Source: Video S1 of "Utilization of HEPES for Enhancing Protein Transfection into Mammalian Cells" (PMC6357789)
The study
The authors mix proteins (antibodies, recombinant proteins, peptides) with a pure solution of HEPES, a common zwitterionic buffering agent, add the mixture to cultured mammalian cells, and test whether and how the proteins get into the cells.

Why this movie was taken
To follow the labelled antibody over time in living, unfixed cells. The cells are 786-O (human renal adenocarcinoma), chosen for their relatively large size. Anti-mouse IgG antibody carrying Alexa Fluor 488 (green) was mixed with 30 mM HEPES for 15 min, then added to cells in Opti-MEM. Filming began after 4 h of incubation if this is Video S1 (24 h if it is Video S2). Single panel, confocal fluorescence, 20x objective; green is the antibody only, and no other structure is labelled. Images were captured every 10 s; no clock or scale bar is printed. White arrows were added by the authors to mark spots to follow.

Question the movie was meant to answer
How do the antibody signals behave over time in live cells?

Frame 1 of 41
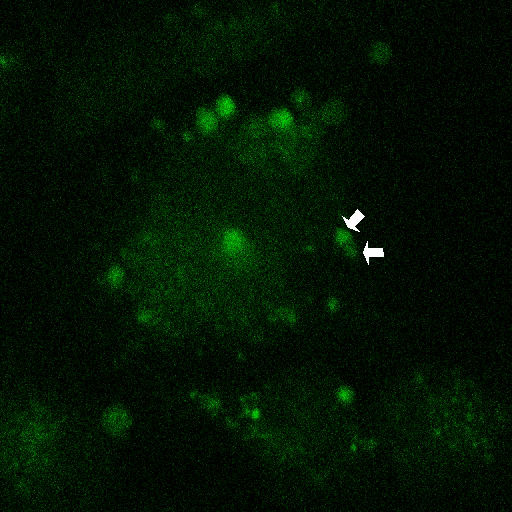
These 786-O kidney cancer cells have been given a protein that cannot normally cross their membrane: an IgG of about 150 kDa, too large and polar to diffuse through lipid. Cells usually take up such cargo by folding plasma membrane around it. In other cells, the resulting endosomes or larger macropinosomes travel along the cytoskeleton, fuse with one another, and pass cargo to lysosomes or recycle it outward. The experiment asks whether antibody premixed with HEPES behaves like vesicle cargo, spreads freely in the cytosol, or simply sticks to the surface as clumps.

Several hours into incubation, the antibody is concentrated in discrete, rounded bodies of very unequal size and brightness, scattered around a faintly labelled, roughly cell-sized area. That pattern fits a mixed population of endocytic compartments, though with no membrane marker, surface-bound aggregates remain possible. The dim haze between them could be antibody in the cytosol, out-of-focus signal or autofluorescence. At the arrows, a brighter body touches a dimmer one, probably two compartments side by side with different antibody loads. A single frame cannot tell whether they are docking, fusing, separating or merely overlapping; their movement over the coming minutes should help.

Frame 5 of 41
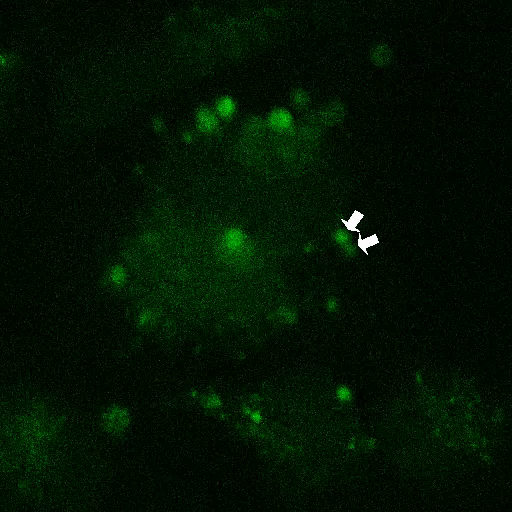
The two arrowed bodies stay in contact for about 30 s without merging. The dimmer one may sit slightly closer to its brighter partner, but the shift is barely above the noise. If they are vesicles, their unequal brightness suggests their contents have not fully mixed: soluble antibody would even out within seconds across a wide fusion pore. Tethered but separate membranes would explain this, as would a narrow pore, or antibody clumped too tightly to diffuse. Lasting contact makes a chance crossing less likely, but doesn't exclude two clumps stuck together.

The other large bodies hardly move, as expected for big compartments held in crowded cytoplasm or anchored to the cytoskeleton, and equally for clumps attached to the surface. In the neighbouring cell, a cluster of small puncta rearranges slightly around its brightest member, probably through local jostling or short motor-driven steps; no sustained transport is visible. No body bursts or empties, so these frames give no sign of sudden antibody release into the cytosol.

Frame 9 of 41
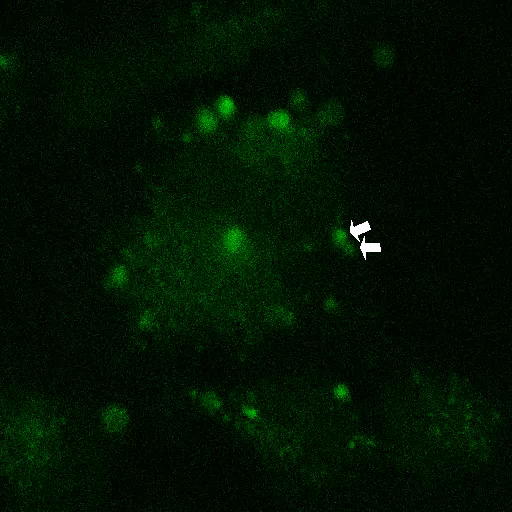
The arrowed pair is still docked rather than merged: after about 60 s of filming the two bodies remain in contact, the lower one still clearly dimmer. Such persistent inequality weakens the idea of a wide opening between two vesicles with freely soluble contents. It still fits membranes held together by tethers, a narrow or transient pore, or antibody packed into clumps that cannot mix.

Faster change occurs among the small puncta in the neighbouring cell. The brightest and its close companion, distinct at the start, draw together within about 10 s and now appear as one elongated body. This could be fusion of two small endosomes, but close apposition below the resolution limit would look the same. Small compartments meet less drag than large ones, so short motor-driven steps or cytoplasmic jostling could bring them together this quickly.

The large bodies otherwise stay near their places, and the haze around them does not clearly brighten, so there is still no sign of antibody escaping into the cytosol.

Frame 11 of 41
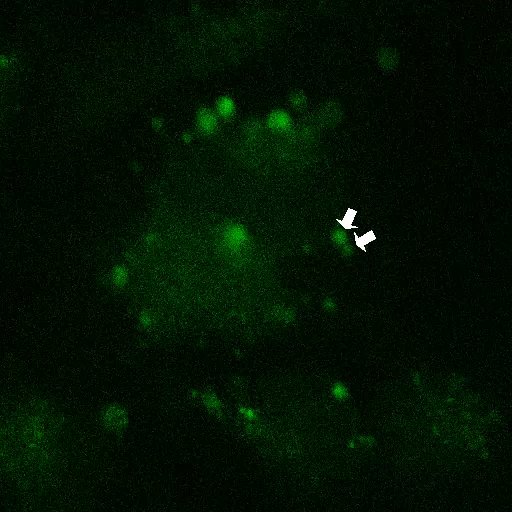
The small puncta in the neighbouring cell now argue against the fusion suggested earlier. The elongated body separates again into a brighter punctum and a smaller companion beside it, so the two had probably only been pressed together below the resolution limit. Brief contact followed by parting is common among endosomes elsewhere, and local jostling or short motor-driven steps could account for it. A fission event, or another punctum drifting into focus, would look similar.

The arrowed pair behaves differently. Its two bodies stay in contact through about 80 s of filming, still separately resolved and unequal in brightness, while the dimmer one perhaps swings slightly around its partner. That would suit a flexible tether between intact compartments, but the shift is close to the noise.

Two large bodies are on the move. The dim one lying apart from the central cell continues a slow slide that began with filming, now amounting to roughly a third of its width. The bright one in the middle of the central cell, almost still until now, starts to shift, by about a seventh of its width within 10 s. Both keep their form, so they move as intact packets rather than spreading.

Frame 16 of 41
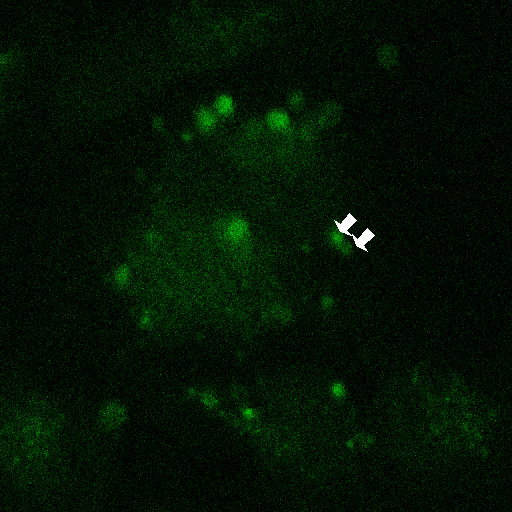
The two arrowed bodies now press together slightly more closely, but they still have not become one uniformly filled compartment. The dip between them is shallower and they look like a single elongated body, yet one end remains about twice as bright. The dimmer partner has swung slightly around the brighter one, continuing the possible pivot noted earlier, though in the opposite sense. If these are vesicles, the shared boundary may be widening or a narrow neck beginning to open. Closer packing or a slight tilt would look the same, so this is not yet evidence of fusion.

In the neighbouring cell, the small companion draws back against the brightest punctum, and the two blur into one spot that stays compact for the last few frames. Having parted once already, they could be in repeated brief contact, though the companion may simply have left the focal plane.

The largest movement is in the central cell, where the bright body near its middle keeps sliding in one direction, by about a third of its own width in 50 s, while the haze beside it stays behind. Such a steady course suggests pulling by motors or by flow of the cortex rather than random jostling, though neither is labelled. Most other large bodies shift much less. The haze varies along with the background outside the cells, so it gives no evidence of antibody escaping into the cytosol.

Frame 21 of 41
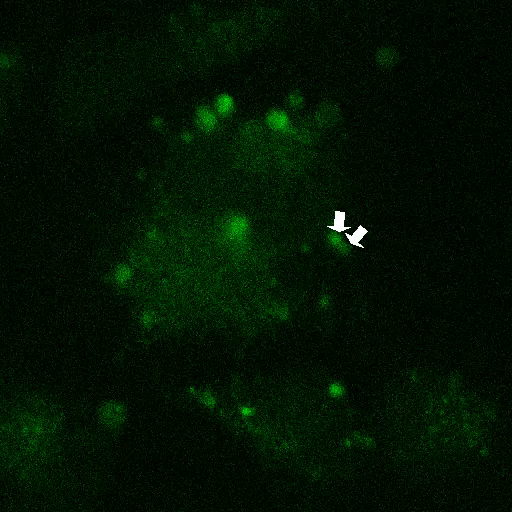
The arrowed bodies are now packed so closely that they read as one short rod with a continuous fade from the brighter end to the dimmer one, and the dip between them is hard to find. The change is gradual over about 40 s, with no sudden step: the distance between their centres shrinks by about a tenth. If these are vesicles, a long flattened contact or a narrow neck would fit. A fully open fusion should normally let soluble antibody even out and membrane tension pull the pair toward a sphere, and neither has happened. In mouse yolk sac cells, late endosomes that fuse with each other round up within 20 to 50 s, whereas fusion with lysosomes through a narrow pore takes 90 to 250 s [PMC11498936], so a slow course is not unusual in itself. Slow fusion of compartments filled with dense, clumped antibody remains possible, as does closer packing of two aggregates below the resolution limit.

In the neighbouring cell, the brightest punctum makes only slight shifts, so it shows jostling rather than clear transport. The bright body in the central cell slows after its earlier slide. The other large bodies creep by a fraction of their width and keep their approximate brightness, giving no sign that any has ruptured or emptied into the cytosol.

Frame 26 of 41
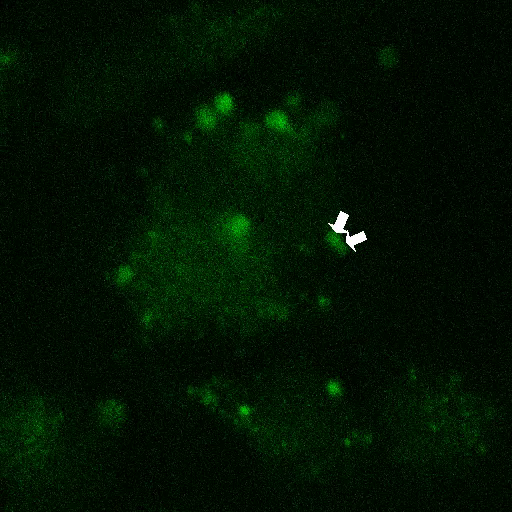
The arrowed pair keeps its slanted rod shape, and antibody becomes somewhat more evenly spread along it. The brighter half, about a third stronger than the other at the start of these 40 s, is now closer to a sixth stronger, but the ratio wavers from image to image and the change is only a little above the noise. The centres draw no closer. If these are vesicles, gradual mixing through a narrow neck would explain this, with dense or clumped antibody slowing the exchange. The body is still elongated, so membrane tension has not rounded it into a single sphere, and complete fusion is not shown. A small tilt of the pair could also even out the brightness, and an added arrow covers the edge of the brighter end. A general loss of focus is less likely, since well-defined bodies elsewhere keep their size.

The summed antibody signal of the pair stays about the same, so neither body has emptied or drifted away, although a small release could be too dilute to detect. The bright body in the central cell has nearly stopped, while bodies near that cell's edges continue their slow creep.

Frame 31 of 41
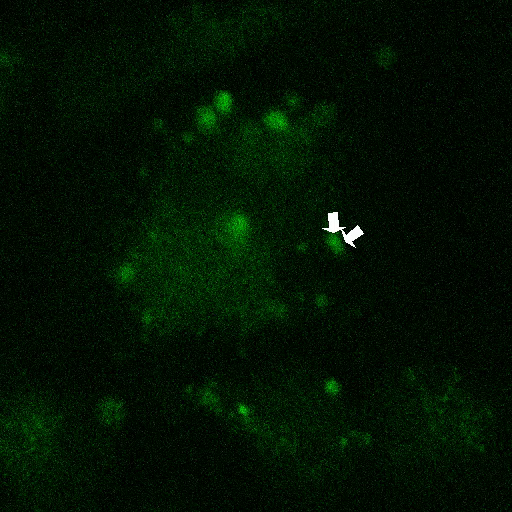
The arrowed pair grows more compact and moves toward becoming one evenly filled body. Over about 40 s the distance between its two centres shrinks by about a fifth, its long axis shortens and swings a little more upright, reversing the earlier pivot, and the two bodies can no longer be told apart by eye. Antibody is still slightly stronger toward one end, but the difference between the halves, about a tenth, is no greater than before, so the gradual evening-out holds. If these are vesicles, slow coalescence around clumped antibody would bring together the shrinking distance and fading gradient. Tighter packing, or rotation that makes one body overlap the other along the line of sight, would do the same.

The summed signal of the pair does not fall and the surrounding haze shows no local rise, so nothing suggests antibody release into the cytosol. The other large bodies persist, those along the arrowed side of the central cell still creeping inward.

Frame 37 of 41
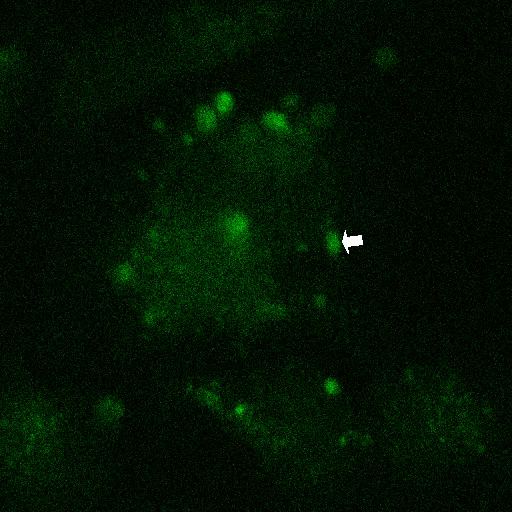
The arrowed pair now looks most like a single compartment: over about 50 s it has swung from a slanted to a nearly upright oval, and the antibody fills it evenly, with no dip or clearly brighter end. Its two halves are equally strong for the first time, and a single oval now describes it as well as two bodies do. If these are vesicles, slow fusion with gradual mixing of dense contents is a reasonable reading. The pair's summed signal has held steady, so the second body has not simply left the focal plane. The oval has still not rounded up, however, and it turned as it became even, so two bodies rotated to overlap along the line of sight remain possible. The authors' switch to one arrow shows their interpretation and is not independent evidence.

A faint patch of antibody just beyond the oval's upper end, also visible midway through this interval, is probably a separate dim compartment or one partly out of focus. It could instead be a part of the pair not yet incorporated.

The other large bodies persist with only small shifts, and the surrounding haze does not rise, so antibody stays packaged as far as this movie can detect.

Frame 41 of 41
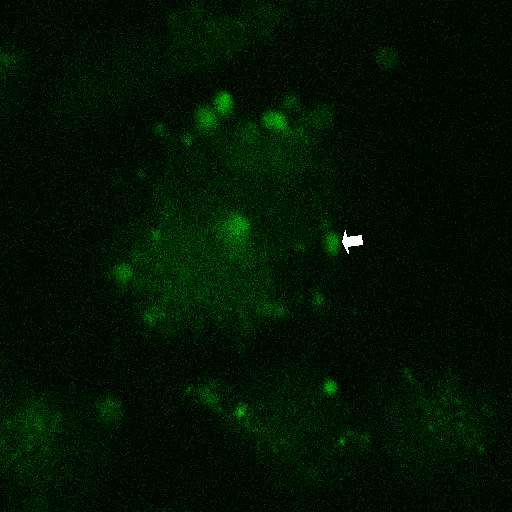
The arrowed pair holds its merged form: for the last 30 s it stays a nearly upright oval, filled evenly with antibody, and no second body reappears. Following a gradual fade of the difference between its halves, this persistence modestly favours one compartment over a chance overlap. If these are vesicles, the slow course from contact to a single oval over several minutes suggests gradual coalescence around dense or clumped antibody, or mixing through a narrow neck. The oval has still not rounded up, and without a membrane marker, two tightly packed bodies or aggregates remain possible. The faint patch beyond its upper end persists without being absorbed, so it is probably a separate, dimmer compartment.

The other bodies barely move in this last interval, but their slow slides have added up. Since filming began, the bright body in the central cell has travelled about two thirds of its width, and a large one in the neighbouring cell more than its own width. The haze shows no sustained rise. Over about five and a half minutes, the antibody behaves mostly like packaged cargo that drifts slowly, occasionally meets and perhaps merges. Visible escape into the cytosol is absent, though slow or dilute release would be missed.

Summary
These 786-O cells carry labelled antibody mainly in discrete bodies of unequal size and load, probably endocytic compartments, although surface clumps were not excluded. In other cells, such compartments dock, fuse and pass cargo onward. Seven of the 41 frames repeat the one before, so at one image per 10 s the movie covers about 330 s.

At the arrows, a brighter and a dimmer body stayed in contact, with no lasting change in spacing, for roughly the first 110 s. They then drew together gradually: a short graded rod by about 170 s, a more compact and nearly even body by about 250 s, and from about 290 s to the end a single, even oval. The difference between the halves faded without a lasting return, and the summed signal stayed about constant. Slow coalescence around dense or clumped antibody would fit, as would two bodies rotating into overlap.

In the neighbouring cell, small puncta touched, parted and touched again within tens of seconds, suggesting jostling or short motor-driven steps. Large bodies moved slowly but steadily; the bright one in the middle of the central cell travelled about two thirds of its width, mostly between about 70 and 170 s. No body visibly burst, and the haze showed no sustained rise.

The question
Partly answered. Over about 330 s the antibody behaves as discrete, persistent packets that shift slowly and sometimes come together. The best case is the arrowed pair: two bodies in frames 1 and 9, a graded rod in frame 21, a more compact body in frame 31, and one oval in frames 37 to 41. Apparent fusion is the favoured reading, but it rests on one pair without a membrane marker, and the oval never rounds up. The movie shows neither how antibody entered nor any visible escape into the cytosol. Slow or dilute release would be missed, and filming began hours after addition.

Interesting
1. The pair took two to three minutes to go from two bodies to one even oval, and stayed oval. In mouse yolk sac cells, late endosomes fusing with each other become round in 20 to 50 s, while fusion with lysosomes through a narrow pore takes 90 to 250 s [PMC11498936]. Here too the neck may be narrow, or the antibody condensed. Confidence is low to moderate. Photobleaching half of one body would test antibody mobility; a membrane dye and z-stacks would test fusion.

2. Bodies on opposite flanks of the central cell converge between frames 1 and 41, by roughly half to one and a half of their own widths. The neighbouring cell's far end also moves toward its near end, which barely shifts. Uniform stage drift cannot do this, so the cells may be contracting, pulling on each other, or carrying cargo inward. Confidence is high for the convergence, low for its cause. A membrane label, with myosin II or microtubule inhibitors, would separate these.

3. A faint haze persists over cell-shaped areas. It could be antibody already in the cytosol, small unresolved vesicles, out-of-focus signal or autofluorescence. Confidence in its origin is low. Cells without antibody, fluorescence correlation spectroscopy, or an antibody against a cytosolic target would help.

